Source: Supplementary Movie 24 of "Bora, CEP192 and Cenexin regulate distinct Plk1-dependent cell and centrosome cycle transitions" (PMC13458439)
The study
The authors deplete three proteins that help activate the kinase Plk1 (Bora, Cep192 and Cenexin), singly or together, in human hTERT-RPE1 cells and test what each does in the cell and centrosome cycles.

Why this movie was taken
It belongs to a live-imaging series timing cell-cycle phases. From the order of the series, it most likely shows cells co-treated with siBora and siCenexin, followed through G2; its own description was not available, so the exact siRNA combination is unsure. Cells carry endogenously tagged mRuby-PCNA (red), used to tell phases apart: diffuse and low in G1 nuclei, punctate in S phase, more uniform and brighter in G2, and off the chromosomes in mitosis. SiR-tubulin (microtubules) and SPY505-DNA (DNA) were also added; probably green and blue respectively, but the paper does not state the colours. Single field, one image every 10 min; printed clock (h:min) 00:00 to 21:10. Scale bar probably 5 µm, as in the rest of the series.

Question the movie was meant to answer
How long do cells with this treatment spend in G2, and do they enter mitosis during filming?

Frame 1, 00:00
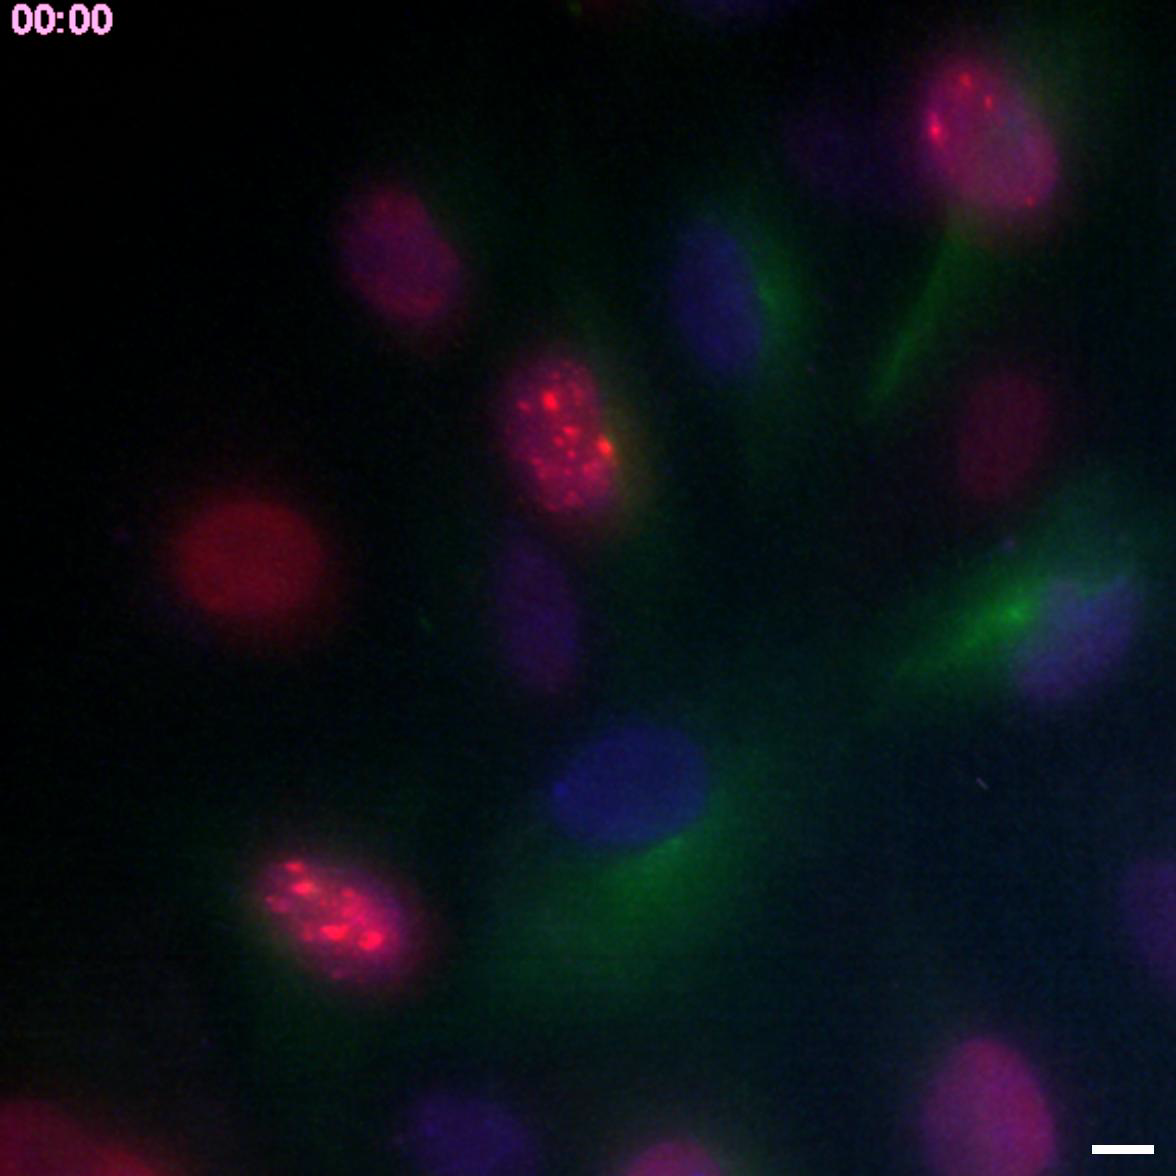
These are unsynchronised human RPE1 cells, each carrying its replication clock in the nucleus. PCNA is the sliding clamp that holds DNA polymerases on the template. It gathers into foci where DNA is being copied and disperses when replication ends. G2 cells then normally build up cyclin B–Cdk1 activity while Aurora A, helped by Bora in the cytoplasm and Cep192 at centrosomes, activates Plk1. Plk1 in turn promotes Cdk1 activation, so losing its co-activators (here probably Bora and Cenexin) should lengthen G2 or block mitotic entry. The movie tests this by timing the interval from loss of PCNA foci to chromosome condensation and spindle assembly.

At the start, three nuclei are in S phase. Two hold many coarse PCNA foci, and a third keeps only a few, mostly near its edge. In other cells such large, sparse foci mark late-replicating heterochromatin, so all three are probably close to G2. Several nuclei have smooth, fairly bright PCNA and may already be in G2, though one frame cannot prove it. Others show DNA but little PCNA, which fits G1 or quiescence. Microtubules converge beside some nuclei, probably at the centrosome, as in interphase. No cell shows condensed chromosomes or a spindle.

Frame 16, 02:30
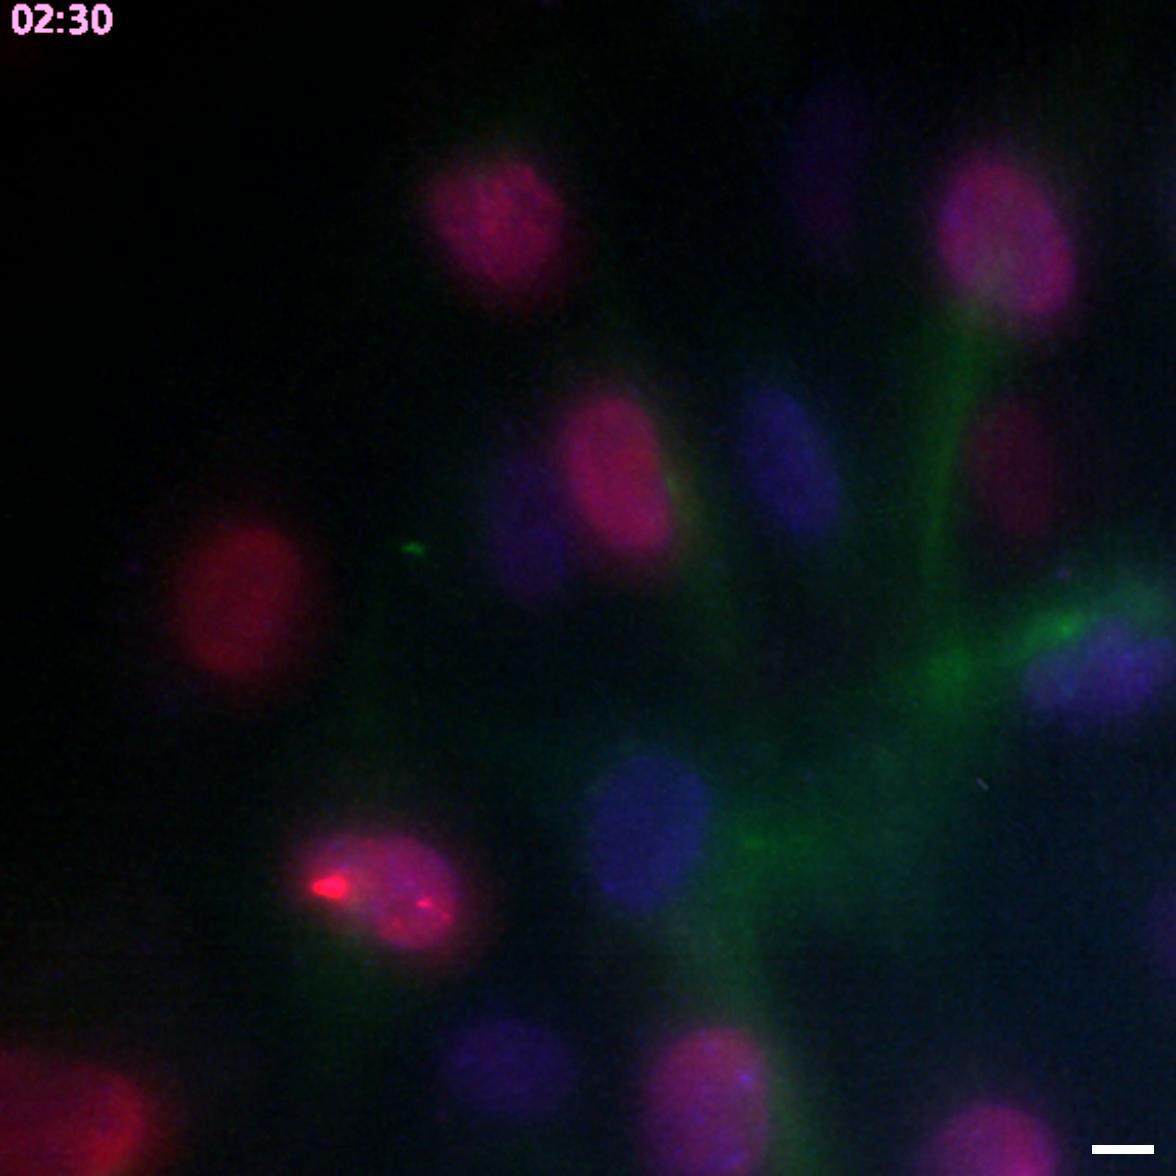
Two cells finish replicating their DNA and enter G2, which starts the clock the experiment needs. PCNA unloads from chromatin once the last forks terminate. The nucleus that held only a few peripheral foci has lost them by 00:20, and the central one thins to a few foci by 01:20 and is smooth by 01:40. Both keep bright, even PCNA, as expected in G2.

The third cell is still finishing S phase. Its scattered foci give way to one large replicating domain at a nuclear end, prominent from 01:40 and still there with a few small foci at 02:30. A compact block of late-replicating heterochromatin could do this, perhaps the inactive X (RPE1 cells are female), but no marker here identifies it.

In the upper-left nucleus, PCNA rises and looks faintly grainy, possibly early S phase. No cell condenses chromosomes or builds a spindle. The new G2 cells are only about 1–2 h in, too soon to call a delay.

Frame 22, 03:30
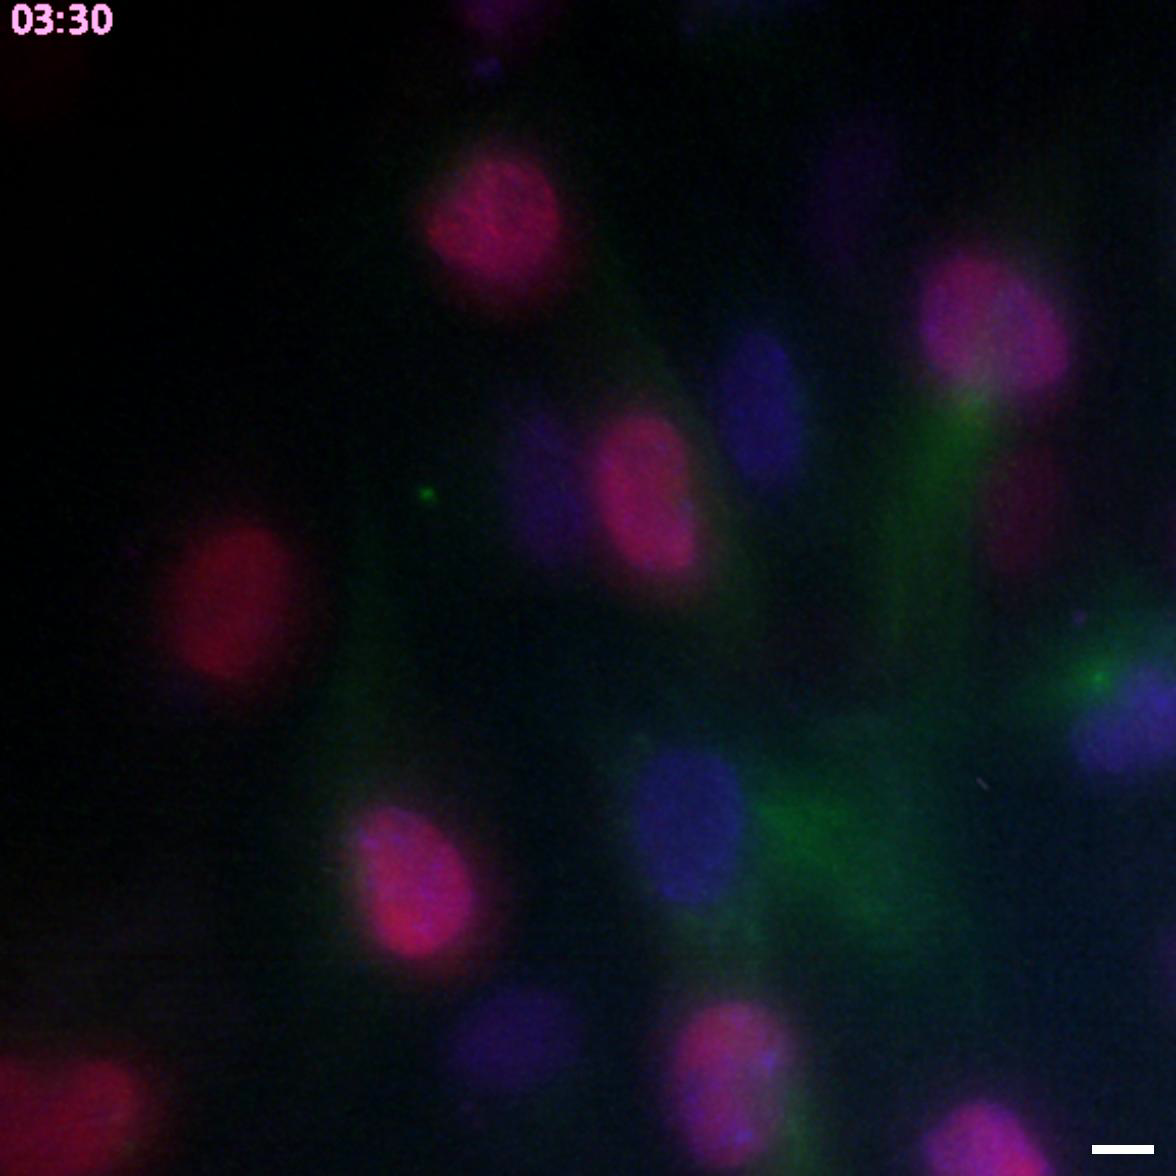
The third cell finishes copying its DNA, so all three cells that began the movie in S phase are now in G2. Its one large replication domain shrinks at 02:40, is a small remnant at 02:50 and has essentially gone by 03:00, leaving bright, fairly even PCNA. Such a quick collapse fits the last neighbouring forks in one late-replicating block terminating together and the clamp being unloaded. This cell's G2 clock therefore starts at about 03:00.

The two earlier cells are now roughly 2 and 3 h into G2, with smooth PCNA and no condensed chromosomes or spindle. Untreated RPE1 cells usually spend several hours in G2, so this is not yet evidence of weak Plk1 activation.

Upper-left, PCNA stays finely grainy without clear foci, so early S remains only a possibility. The upper-right cell moves its nucleus toward its microtubule-rich extension, which broadens as it does so, probably ordinary interphase migration and reshaping.

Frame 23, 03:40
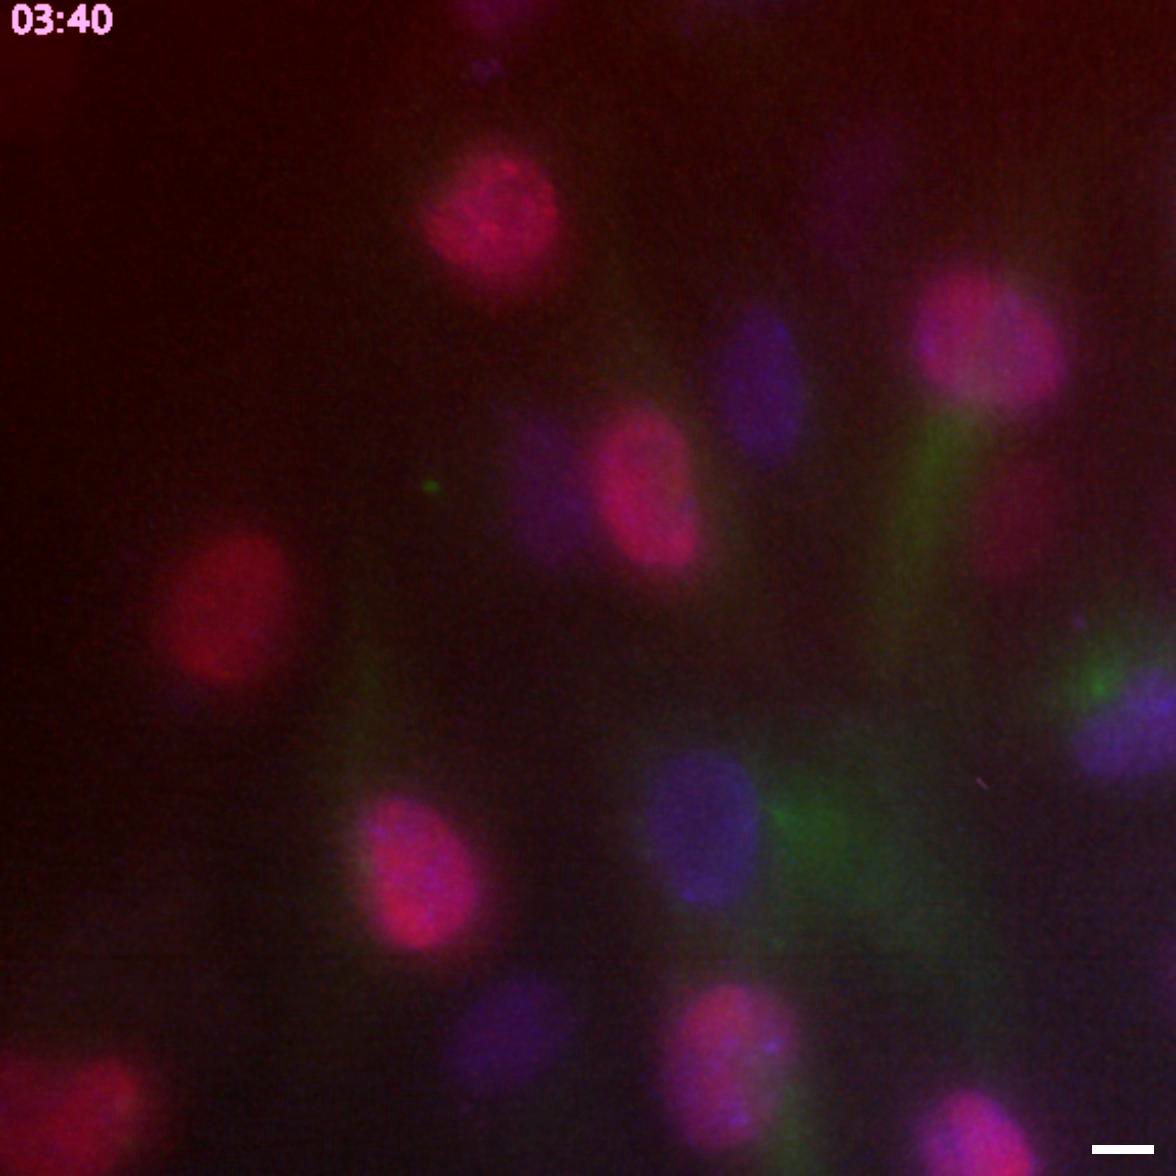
The G2 cells stay in G2: the three that finished replication during filming are now about 3 h 20 min, 2 h and 40 min in, and none shows condensed chromosomes or a spindle. Their PCNA is still nuclear and without replication foci. The PCNA-channel haze outside the nuclei rises across the whole field, including cell-free areas, so it is an imaging change and not clamp released by nuclear envelope breakdown.

The upper-left nucleus gives the one hint of progress: its grainy PCNA now includes several brighter specks, mainly near the upper rim. This modestly strengthens the early S-phase reading, in which clamps load at newly fired origins, but the specks must persist in later frames because a focus shift could also sharpen them.

Beside the low-PCNA nucleus near the centre, microtubules still converge on a point next to the nuclear edge, probably the centrosome, so this array remains interphase-like.

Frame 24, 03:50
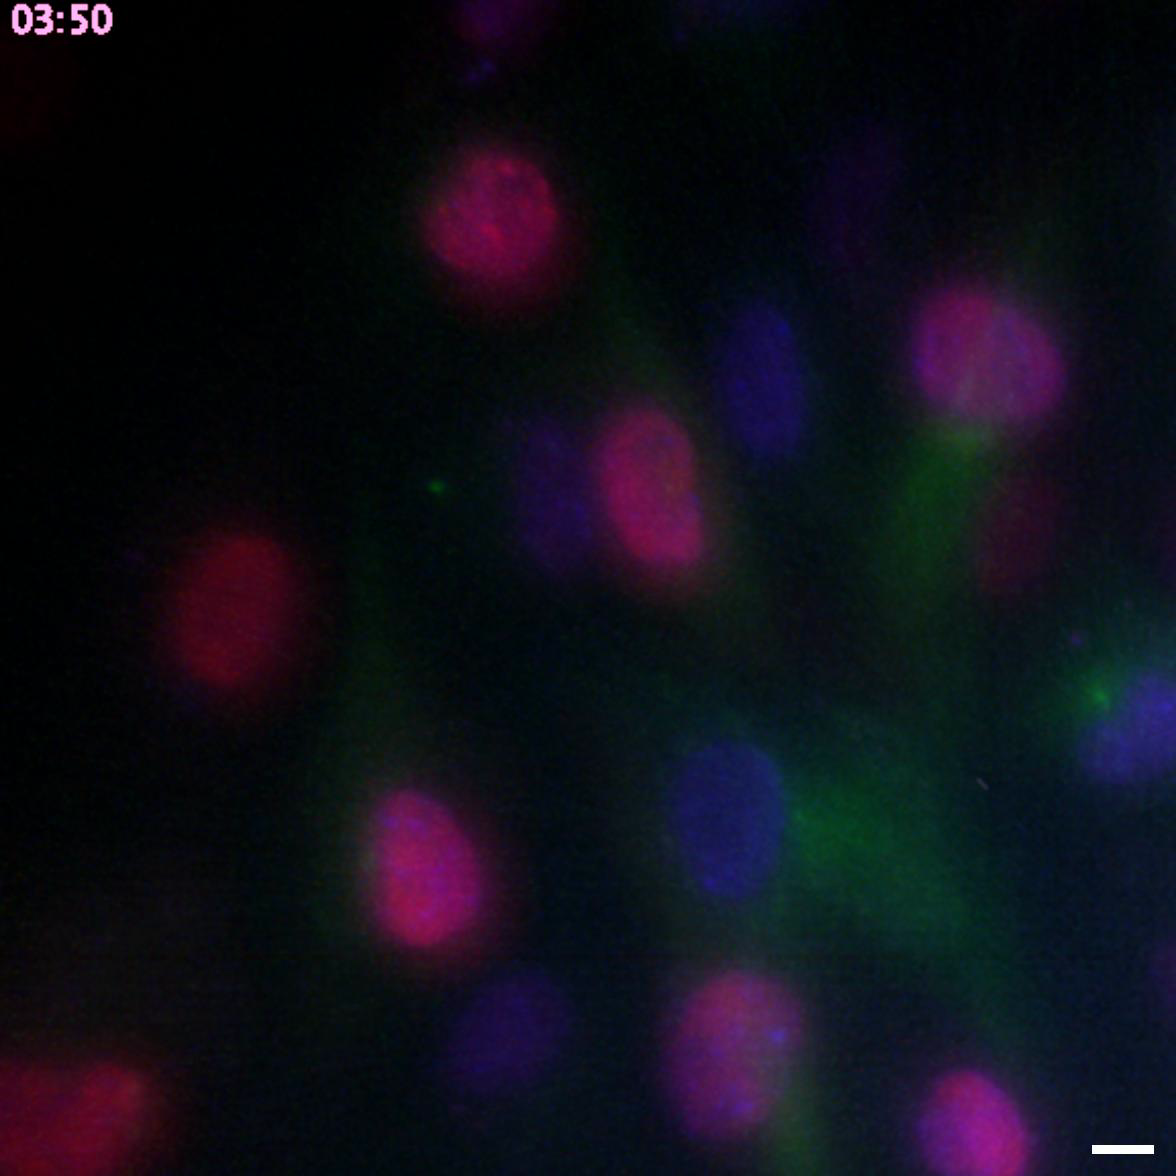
The G2 cells remain in G2, now about 3 h 30 min, 2 h 10 min and 50 min after their foci were lost. Their PCNA stays inside intact-looking nuclei, with no condensed chromosomes or spindle. The PCNA-channel haze has gone across the whole field, which confirms it was an imaging fluctuation. None of these times yet shows a delay.

The upper-left nucleus keeps its bright PCNA specks near the upper rim and in the interior. Persistence makes a passing focus change less likely and modestly favours early S phase, though the foci are still too few to be sure.

The low-PCNA cell near the centre shifts its nucleus toward its microtubule-rich side, farther than its neighbours move. The bright microtubule convergence point travels with it, staying at the nuclear edge. This fits a centrosome tethered to the nucleus, probably through LINC complexes and dynein, during ordinary interphase migration. Nothing here suggests centrosome separation before mitosis.

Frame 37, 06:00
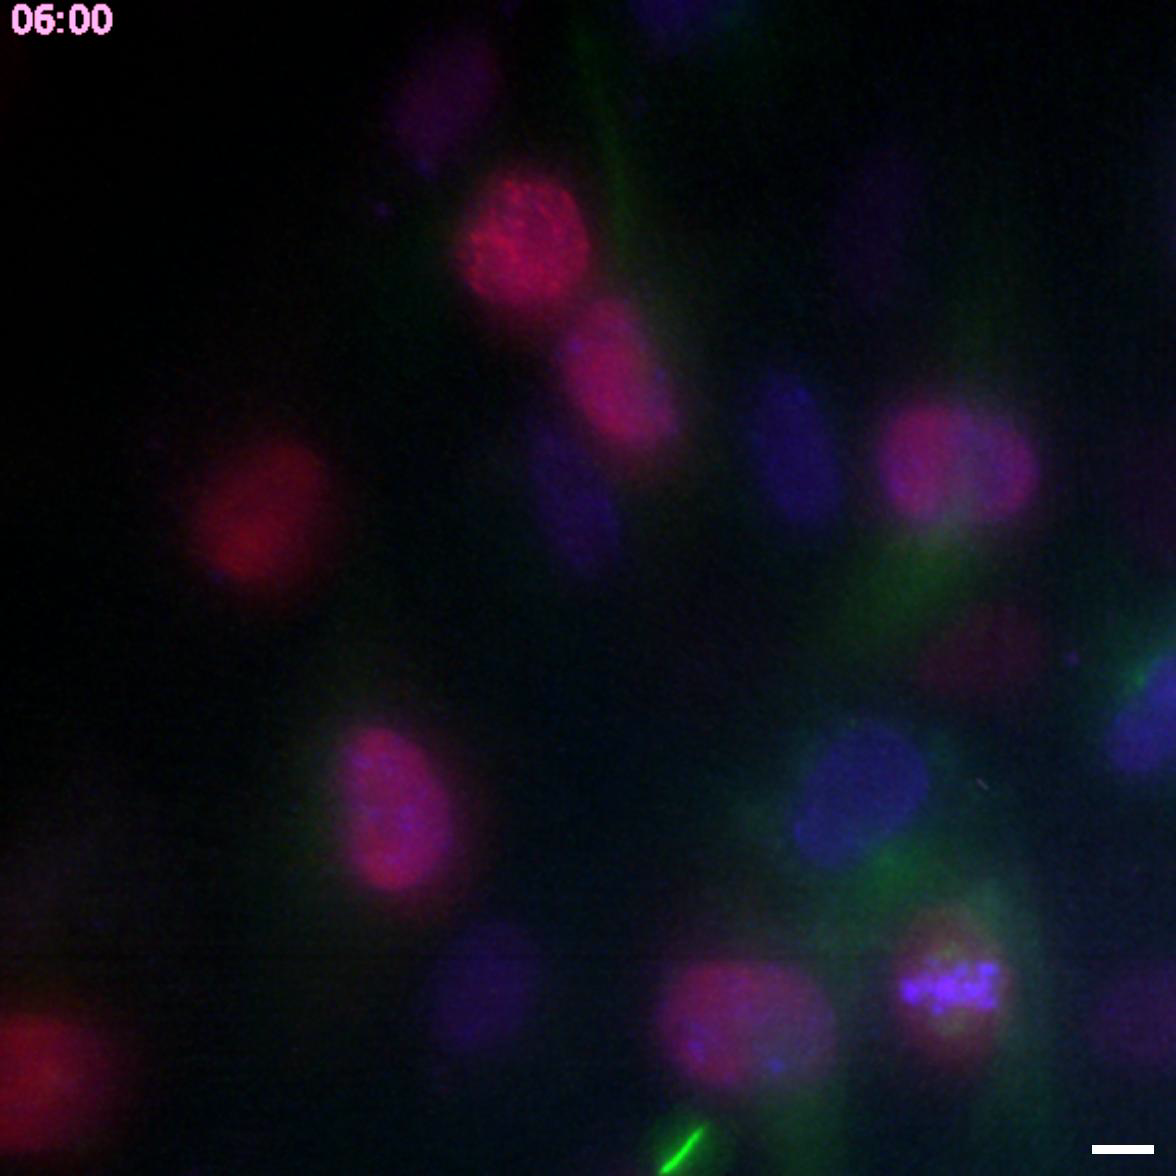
A cell near the lower right commits to mitosis, the first in the field to do so. Its chromatin condenses into coarse clumps inside a still PCNA-filled nucleus by 05:40. By 06:00 PCNA has spread through the cytoplasm, the chromosomes form a ragged band and tubulin gathers at two poles. The nuclear envelope therefore broke down between those times, and a bipolar spindle gathered the chromosomes quickly, as in late prometaphase or early metaphase. Plk1 normally supports both entry and kinetochore attachment, so this cell probably keeps enough activity, through incomplete knockdown or the remaining activator. The visible part of its nucleus has been free of PCNA foci since 00:00, so its G2 probably lasted at least about 5 h 40 min, against roughly 4 h in one siControl cell of the same study.

The upper-right and central G2 cells, about 5 h 40 min and 4 h 20 min in, still have intact nuclei, which does not yet prove delay.

The upper-left nucleus gains many fine PCNA foci that persist and multiply, making S phase, probably early, the best reading.

At the bottom edge, a short, dense microtubule rod appears by 05:40 within a faint rounded tubulin halo that holds no DNA. No daughter pair flanks it, so it could be a cytoplasmic fragment, a midbody remnant or a dye aggregate.

